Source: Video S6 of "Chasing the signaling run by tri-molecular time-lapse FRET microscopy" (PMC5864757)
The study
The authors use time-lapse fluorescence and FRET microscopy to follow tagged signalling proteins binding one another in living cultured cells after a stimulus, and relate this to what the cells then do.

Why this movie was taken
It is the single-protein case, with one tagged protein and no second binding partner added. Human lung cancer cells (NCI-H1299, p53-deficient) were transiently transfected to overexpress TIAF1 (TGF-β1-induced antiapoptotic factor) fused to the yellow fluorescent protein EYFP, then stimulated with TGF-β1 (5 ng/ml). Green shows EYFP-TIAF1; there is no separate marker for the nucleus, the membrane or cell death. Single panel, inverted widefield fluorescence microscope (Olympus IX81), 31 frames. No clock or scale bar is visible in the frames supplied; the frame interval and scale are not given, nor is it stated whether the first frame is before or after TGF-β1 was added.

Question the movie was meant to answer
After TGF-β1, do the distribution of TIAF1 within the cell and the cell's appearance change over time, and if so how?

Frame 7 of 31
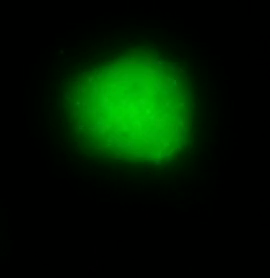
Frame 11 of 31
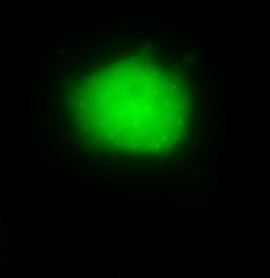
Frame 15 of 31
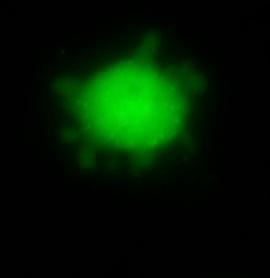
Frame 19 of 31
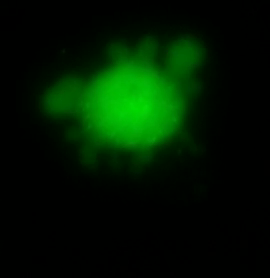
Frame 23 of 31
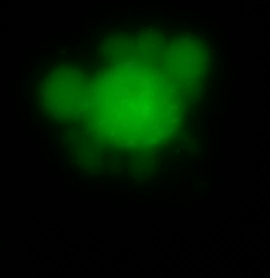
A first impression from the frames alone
Marginal EYFP-TIAF1 puncta appear as retraction begins, then stay with the body. Seen: only a few puncta are present in frame 6, about a dozen in frame 7 and about 15 soon after, before clear blebbing. They also occur beside an edge that hardly moves. Diffuse protein fills the lobes, while many puncta stay at the body margin. Known from other work cited in the notes: TIAF1 can self-associate after TGF-β1. Inference: a small cortex-bound pool may assemble or become visible as adhesion and tension change, so clustering could follow detachment and need not cause it. Vesicles, membrane folds, or cortex lifted into focus are alternatives.

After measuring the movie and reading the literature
Rim spots appear as one dying cell shrinks
In one filmed lung cancer cell given TGF-β1, small bright spots of the tagged protein TIAF1 appear, mostly near the rim, as the cell begins to shrink and before it blebs; the authors already report this as TIAF1 clumping, and the film cannot tell clumping from an effect of the shrinking.

No EYFP-alone cell, untreated cell, z-stack, marker or second TIAF1 cell was available, so cause and mechanism are untested. Everything below concerns one cell.

After TGF-β1 this cell contracts, rounds and blebs. The first reader saw EYFP-TIAF1 spots appear at its margin as contraction began. The spots are real. With an absolute detector, 0-3 outer spots per frame are found in frames 1-6 and 10-16 in frames 7-14; injected spots of 12 grey levels were recovered in 94 of 96 trials in frames 3 and 5, against 7.5-24.6 levels for real puncta. In-focus puncta of that strength were thus absent early; fainter ones or ones at another depth may not have been. A debris speck stays equally sharp over frames 3-22, arguing against stage refocusing.

Four points narrow the observation. First, rim location is a preference: 80 outer against 15 inner detections over frames 7-14 on about half the area each, counting recurring spots, and not significant in every frame. My earlier all-at-the-rim count came from a detector biased against the bright centre. Second, the jump at frame 7 is partly compression: the sharper Fig. 3a already shows many puncta at 1.0 h, in a cell shaped like frame 6, and essentially none at 0.5 h. Third, area is down 9% by frame 5 and 16% by frame 6, so spots and retraction start together within resolution and neither can be put first. Fourth, spots fade into noise after about frame 21, and absence from lobes is not established, since test spots there were recovered only 43-72% of the time. Spots beside barely moving sides are confirmed: 2-5 px there, 28 px at the lower edge.

The authors call these spots TGF-β1-induced self-aggregates, arising within 60 min and before blebbing at 180 min. A marginal pool fits the membrane/cytoskeleton fraction described in the group's review. Yet paxillin in ATP-treated osteoblasts and caveolin-1 at retracting mitotic edges also form peripheral foci, so vesicles, folds or cortex are open rivals. Other movies carry other proteins and the Fig. S1 controls are hyaluronan FRET vector controls.

Puncta before blebs is the paper's own claim about this same cell. What remains as new is small: counts, a rim preference, overlap with contraction and spots beside static edges. An EYFP-alone cell rounding under the same microscope is the first test needed.

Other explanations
1. Vesicles, caveolae or membrane folds gathered by contraction, with EYFP-TIAF1 as cargo or bystander: about 0.3. For: mostly marginal, coincides with contraction, and some inner spots exist (15 of 95 detections); caveolin-1 gathers at retracting mitotic edges. Against: that follows the fast-retracting edge, whereas these also lie beside nearly fixed edges. No marker.
2. Adhesion-type foci recruiting the protein: about 0.1. For: GFP-paxillin rim spots accompany blebbing. Against: those last under 4 min, while these are followed over many frames, hours if frames are about 12 min (inferred); no TIAF1-paxillin link found.
3. Foci already present but out of focus, or hidden until background or cell height changed: about 0.15. For: widefield; faint precursors not excluded. Against: debris stays equally sharp; 12-level spots would have been seen in frames 3 and 5 in 94/96 injections, though injections are in focus and cannot exclude foci at another depth.
4. Compression or noise: below 0.03. Spots persist and appear in Fig. 3a; compression hides some at frame 6.
The remainder is left to unlisted causes.

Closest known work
Nearest, opened: PMC5864757 (source). Same cell, same puncta, same order before blebbing. Left as new: counts, a rim preference, overlap with retraction, and spots beside nearly static edges, in one cell.
PMC6733429 (opened, passages): review; TIAF1 self-aggregates in aberrant TGF-β signalling, and part of overexpressed TIAF1 is at the membrane/cytoskeleton area; no rounding time course in the passages read.
PMC6637503 (opened, passages): overexpressed TIAF1 forms cytoplasmic puncta retaining p53 and WWOX; not tied to retraction there.
PMC4981022 (opened, passages): TGF-β1 causes TIAF1 and TPC6AΔ aggregation; no rim puncta during rounding in the passages read.
PMC3460167 (opened, passages): GFP-paxillin forms new peripheral spots as ATP-treated osteoblasts bleb, STAT1-GFP does not; different protein, stimulus and lifetime.
PMC4910015 (opened, passages): caveolin-1 gathers at retracting cortex in mitotic rounding; different protein, not apoptosis.
PMC10165398 (abstract opening only): partial adhesion loss triggers cortical remodelling and rounding.
The original TIAF1 report cited by the source was not reachable (two ids tried from memory), so prior description of rim puncta there cannot be excluded.

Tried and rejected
DoG maxima with a relative threshold: dozens of false spots from compression and edges in every frame. 'All puncta at the rim' from the relative detector: withdrawn after the absolute-threshold test found inner spots too. Random-position controls: usable only near frame 7. Backward tracks: near background, not proof of precursors. First lobe test: discs overlapped lobe edges; repeated with smaller discs, still inconclusive. Fixed 40-level edges hardly moved because the halo brightens; replaced by half-maximum edges.

